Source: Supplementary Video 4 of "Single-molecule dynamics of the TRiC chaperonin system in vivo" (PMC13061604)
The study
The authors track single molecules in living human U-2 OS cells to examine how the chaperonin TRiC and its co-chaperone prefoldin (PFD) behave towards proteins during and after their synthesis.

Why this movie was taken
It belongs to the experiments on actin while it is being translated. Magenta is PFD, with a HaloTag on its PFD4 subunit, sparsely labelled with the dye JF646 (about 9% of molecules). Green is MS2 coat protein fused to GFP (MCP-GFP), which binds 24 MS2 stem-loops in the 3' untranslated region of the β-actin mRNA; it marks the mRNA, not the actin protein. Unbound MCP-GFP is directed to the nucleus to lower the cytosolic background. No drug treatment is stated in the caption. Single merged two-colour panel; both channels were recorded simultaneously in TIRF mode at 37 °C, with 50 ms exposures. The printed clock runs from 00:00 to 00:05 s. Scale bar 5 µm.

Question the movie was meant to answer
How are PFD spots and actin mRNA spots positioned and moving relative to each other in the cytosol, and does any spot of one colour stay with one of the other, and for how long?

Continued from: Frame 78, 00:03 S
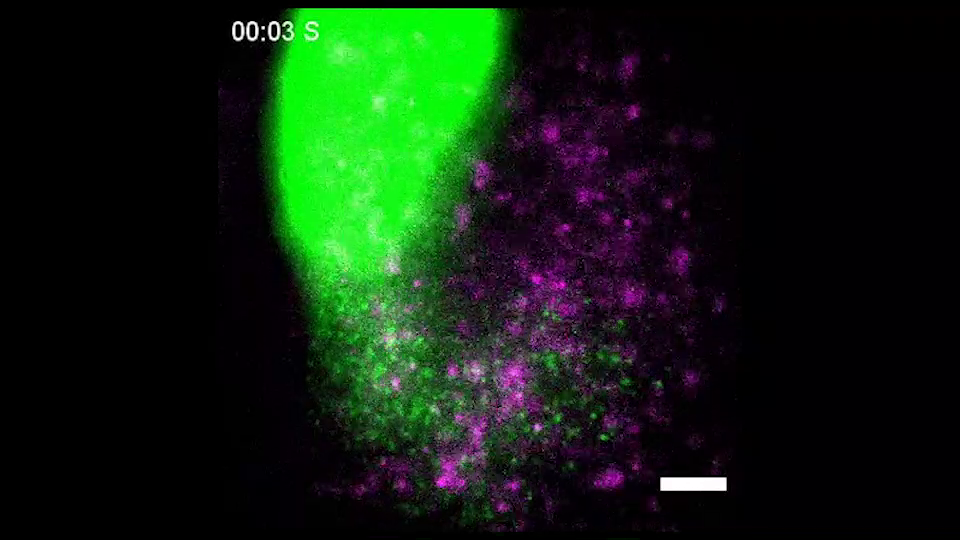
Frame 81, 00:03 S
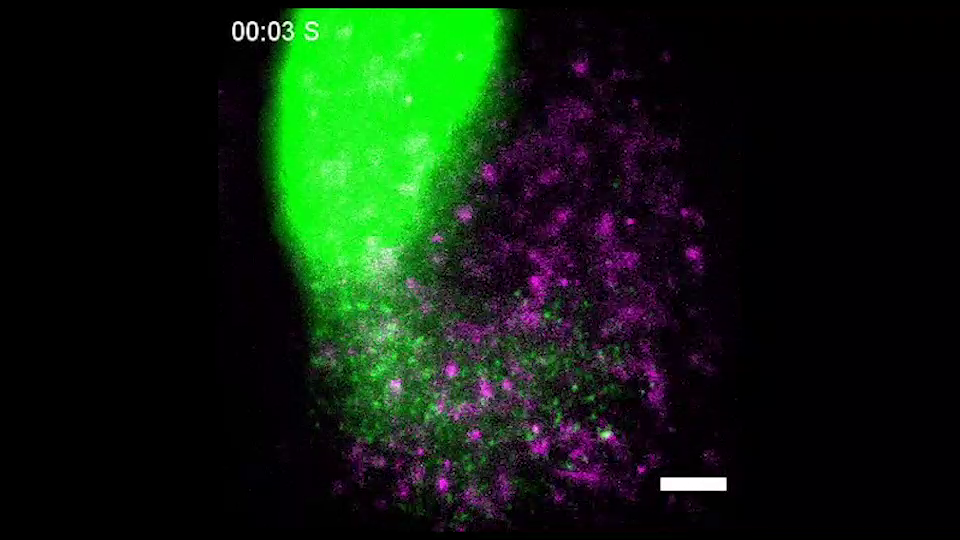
PFD is still held on the same actin mRNA in the lower mRNA zone, now for roughly 1.9 s. The mixed signal stays compact and shifts no more than about 0.2 µm, even as a separate PFD patch arrives just over a micron away in the last two exposures. The visit is therefore unlikely to reflect general PFD crowding there, and PFD on nascent actin remains the likeliest link.

The outer-edge mRNA, left largely bare before, gains overlapping PFD signal at the end, while its own MCP-GFP signal brightens. This could be a new contact with an mRNA moving deeper into the TIRF field, but it is too brief to call binding.

The broad PFD patch inside the zone persists for two exposures, then gives way to two compact spots, supporting a group of several molecules. At the nucleus-facing border, one PFD spot holds while its partner dims in the last exposure, through release, blinking or axial movement.

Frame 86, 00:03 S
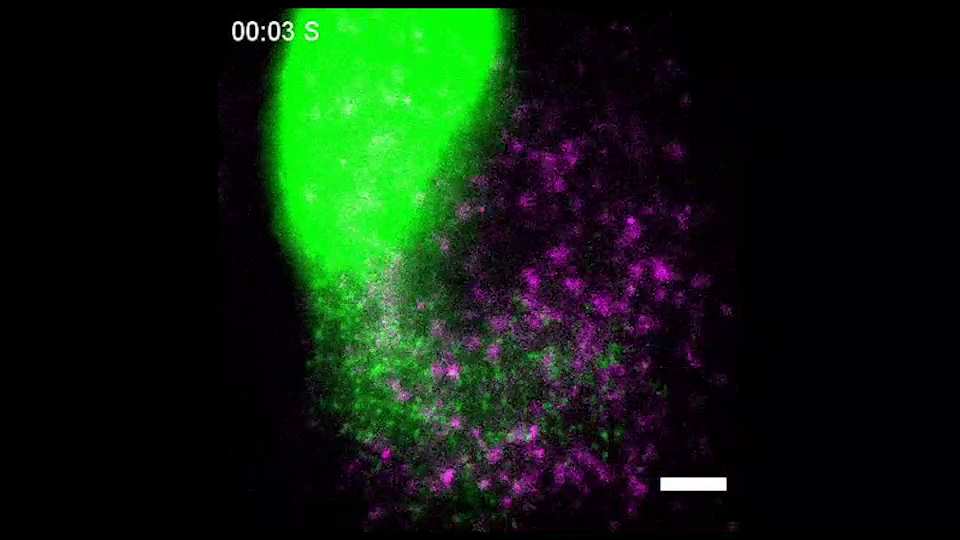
PFD stays where it was in the lower mRNA zone, but the actin mRNA signal under it drops away. The two remain together for the first new exposures, completing about 2 s of coincidence; in the last two, mRNA signal on the spot falls almost to nothing while PFD stays nearly as bright, within about 0.2 µm of its place. PFD therefore has not simply let go and diffused off. Either the mRNA tilted out of the TIRF layer or moved away from a complex that still holds PFD, which makes a nascent-actin anchor on that mRNA less certain. Another mRNA close beside it remains visible.

The outer-edge mRNA had only a short contact: PFD surrounds it, shifts to its side, then disappears within about 0.15 s, while the dimmer mRNA stays put. Probing or chance passage therefore explains it better than a hold.

A broad PFD patch in the upper zone lingers beside mRNA signal for several exposures before breaking up, probably a changing group of molecules. The PFD spot nearer the nucleus within the zone holds, briefly blurring, and another in mRNA-poor cytosol remains fixed before extra PFD joins it, so stable stops still do not require detectable actin mRNA.

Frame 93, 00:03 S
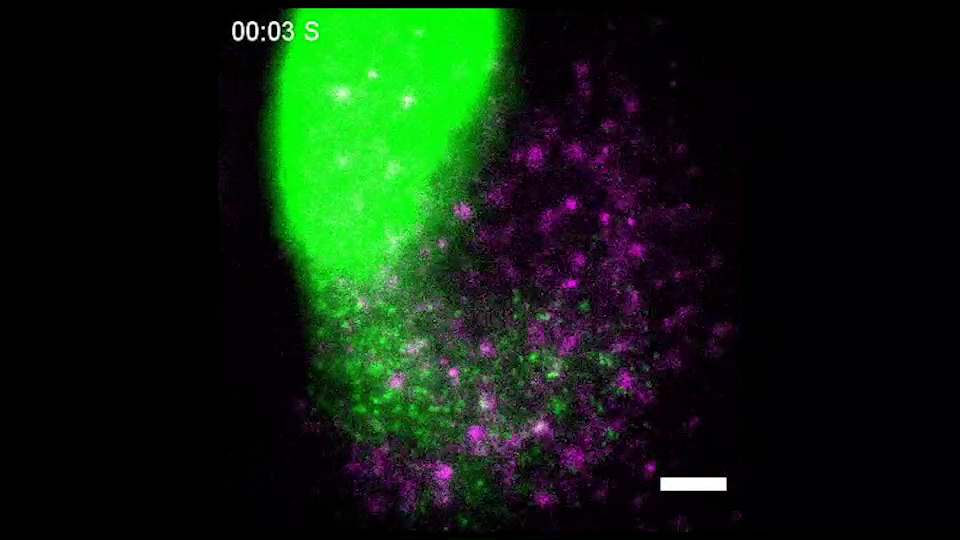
PFD stays at its place in the lower mRNA zone through a gap of about 0.2 s without mRNA signal, and then mRNA reappears with it. A PFD spot shows in every distinct exposure, but mRNA signal on it is near background at first, returns as a mixed patch broadened by extra PFD, and lasts to the end. PFD could be staying on nascent actin while the mRNA dips out of the TIRF layer and back, or a PFD held on some other slow structure could be meeting mRNA again. The break is in the mRNA signal, so it does not look like PFD leaving and rebinding, though one PFD replacing another unseen is possible. PFD has now held near this site for over 2 s.

A new mixed spot toward the nucleus appears only in the last exposure, too brief to call a visit. Several mRNAs higher in the zone hold position with little or no PFD.

At the nucleus-facing border, one PFD spot remains fixed while its partner is lost, so the two are probably held independently. A bright PFD patch near the outer side of the zone forms and disperses at once.

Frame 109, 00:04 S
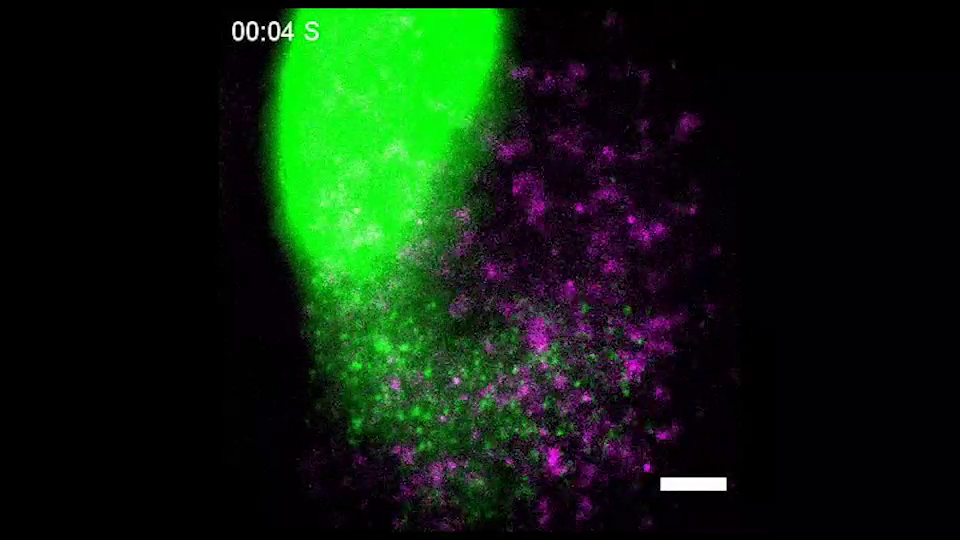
PFD outlasts the actin mRNA at the site of the long visit. In the lower mRNA zone the two signals coincide for the first part of the interval, the mRNA then fades, flickers back briefly once and is gone, while a PFD spot traceable from the same site stays through the last exposure, wandering up to about 0.8 µm. Their coincidence therefore spans about 2.7 s, with one short gap, and ends by loss of mRNA signal. The whole complex did not leave the TIRF layer and PFD did not depart: the mRNA moved off or out of the layer, or its own label failed, while PFD remained on something slow.

A compact PFD spot nearer the nucleus also persists to the end, creeping about 0.6 µm. Actin mRNAs flank it about half a micron away, and the signal beneath it is mostly diffuse, so it is not a clear pair.

Other mRNAs hold position without lasting PFD: one at the nucleus-facing border stays largely bare, and two neighbours farther in meet a broad PFD patch only late, which then shifts. In mRNA-poor cytosol, one PFD spot remains fixed, probably on another client.

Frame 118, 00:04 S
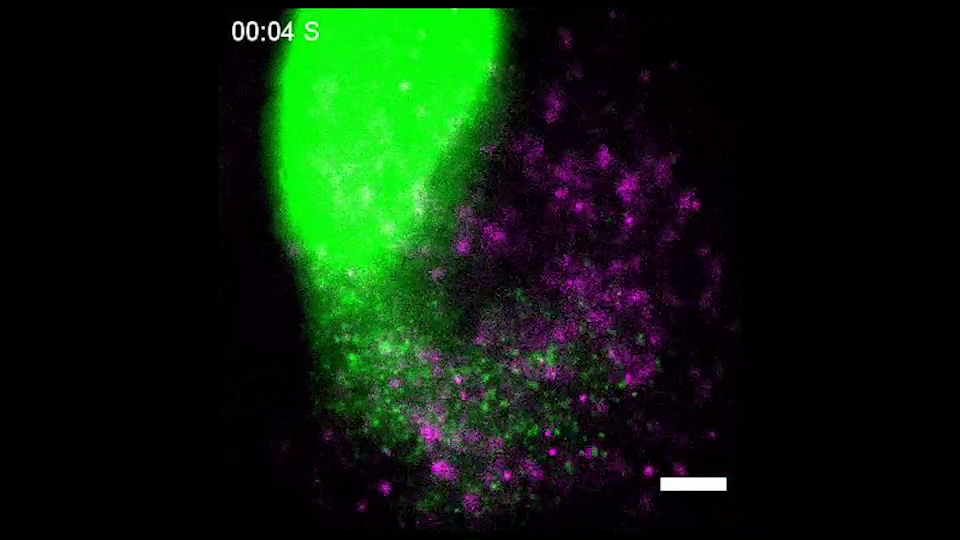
PFD holds its place near actin mRNAs but only passes across others. The PFD spot left behind in the lower mRNA zone stays compact throughout, within about half a micron, with no mRNA signal of its own, so whatever slows it there does not need that visible mRNA. The PFD spot nearer the nucleus stays put as well, no longer creeping, between mRNAs about half a micron away and without a distinct one on it; PFD on nascent actin is possible but not shown. A new stop begins farther out in the zone, where a compact PFD spot appears beside faint mRNA signal and then holds.

A contrasting contact occurs farther from the nucleus: a broad PFD patch spreads over a cluster of mRNAs, then largely clears by the next distinct exposure, while mRNA signal stays there to the end. That speed fits passing or briefly probing molecules.

The firmest stops still lack detectable actin mRNA. Two PFD spots in the mRNA-poor cytosol beside the nucleus keep nearly fixed positions, probably held by other clients on slow, large complexes. The last PFD spot at the nucleus-facing border, by contrast, fades to a faint remnant.

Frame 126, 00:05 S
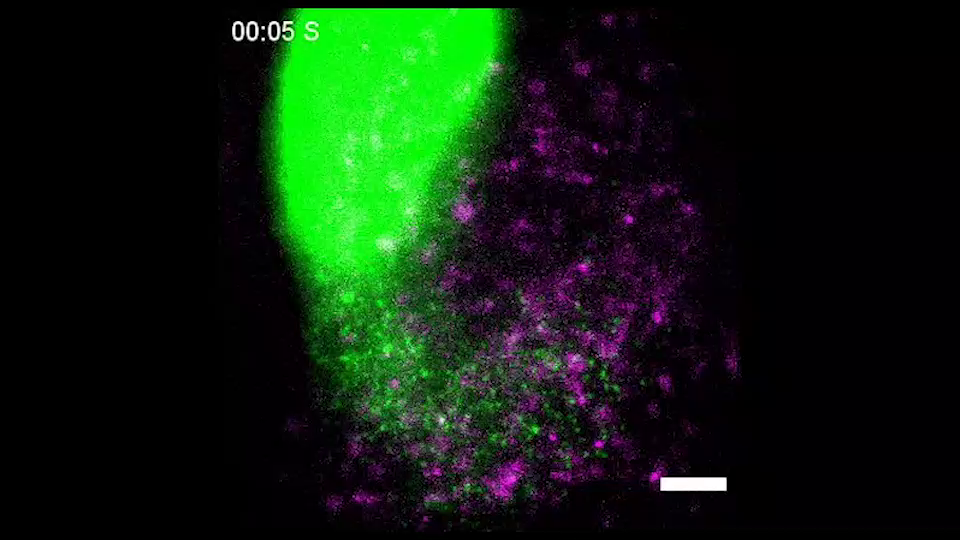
PFD's firmest stops again lack evident actin mRNA, while its contacts with mRNA are short or repeated. One PFD spot in mRNA-poor cytosol and another within the mRNA zone, with no distinct mRNA on it, keep their places within about 0.2-0.3 µm in every distinct exposure. Both are probably held by other clients, though an unlabelled actin mRNA would look alike. The PFD spot from the long visit in the lower zone is also still there, without mRNA.

The spot I followed nearer the nucleus holds for most of the interval but is almost lost in the last exposure, through release, bleaching or axial movement. At the outer edge, PFD overlaps mRNA signal, spreads, is lost and reappears about half a micron away, suggesting repeated probing. A new compact mixed spot, toward the nucleus, lasts only the final two exposures, too few to call binding. A bright PFD patch over mRNAs disperses by the next exposure.

Across the movie, most PFD passes by. One PFD spot and one actin mRNA stayed together for over 2 s, which fits holding of nascent actin, but PFD outlasted the mRNA signal, and PFD stops without visible actin mRNA lasted longer still.

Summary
Actin's nascent chain cannot fold alone. PFD is known to bind such chains early and pass them to TRiC (PMC8801880), here while ribosomes may still be translating β-actin mRNA. In this U-2 OS cell, MCP-GFP-marked mRNAs lie mainly in cytosol on one side of the nucleus, while PFD also spreads through mRNA-poor cytosol. From 00:00 to 00:05, most PFD relocates or vanishes between exposures: after 0.2 s only about a quarter of bright PFD spots have a spot within 0.3 µm of their place, against about half of bright mRNA puncta. That is expected for a mobile chaperone among bulky mRNPs; translating β-actin mRNAs are known to move slower (PMC4764586).

A few PFD spots stop. One overlapped an mRNA for about 0.2 s, then disappeared by 00:01 while the mRNA remained. In the lower mRNA zone, a PFD spot already stopped there was joined by an mRNA at about 1.3 s; they stayed together for about 2 s, lost mRNA signal for 0.2 s, coincided again until about 4 s, and PFD then remained without mRNA to the end. Stops without visible actin mRNA lasted longer: one in mRNA-poor cytosol spans all 5 s, and a group at the nucleus-facing border holds for about 4 s before fading. The overall distribution changed little.

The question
PFD and actin mRNA mostly occupy separate positions: mRNAs move slowly, while PFD passes within tenths of a second. PFD spots coincide with strong mRNA signal about twice as often as displaced positions do (roughly 13% against 6%). One pair clearly stays together, for about 2 s and, after a gap, up to 2.7 s in all. Its two signals wander together, which supports a physical link and fits PFD holding nascent actin. But the mRNA came into view after PFD and was lost before it, so PFD may have been anchored elsewhere.

The movie answers partly. Displaced positions give chance pairs lasting up to about 1 s in this crowded zone, so the shorter overlaps prove little. Relays of PFD are possible, and bleaching or axial movement can hide true endings. Repeated frames only pad the playback and do not alter durations. With 9% labelling, bare mRNAs may carry dark PFD. Translation and nascent actin are invisible, and no puromycin comparison is shown.

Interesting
First, PFD stops for 4-5 s in cytosol with little detectable actin mRNA, longer than on any visible actin mRNA. It may be holding other clients, such as tubulin, or actin from unlabelled mRNA. I am sure of the stops, not the partner or that one molecule stays throughout; imaging PFD with ribosomes, with and without puromycin, would test this.

Second, broad PFD patches form and disperse within one or a few exposures. I called them groups, but fast PFD smeared during 50 ms, or lying out of focus, could look similar. I am unsure; shorter exposures, sparser labelling and photobleaching-step counts would separate these.

Third, within the imaged field, which cuts off part of the nucleus, actin mRNA is concentrated on one side of the nucleus throughout, while PFD is not. This may be localized actin synthesis, known from other cells' protrusions, but TIRF depth and uneven adhesion could contribute. I am confident of the pattern here, not its cause; volumetric imaging, 3'UTR zipcode deletion and a translation reporter would help.

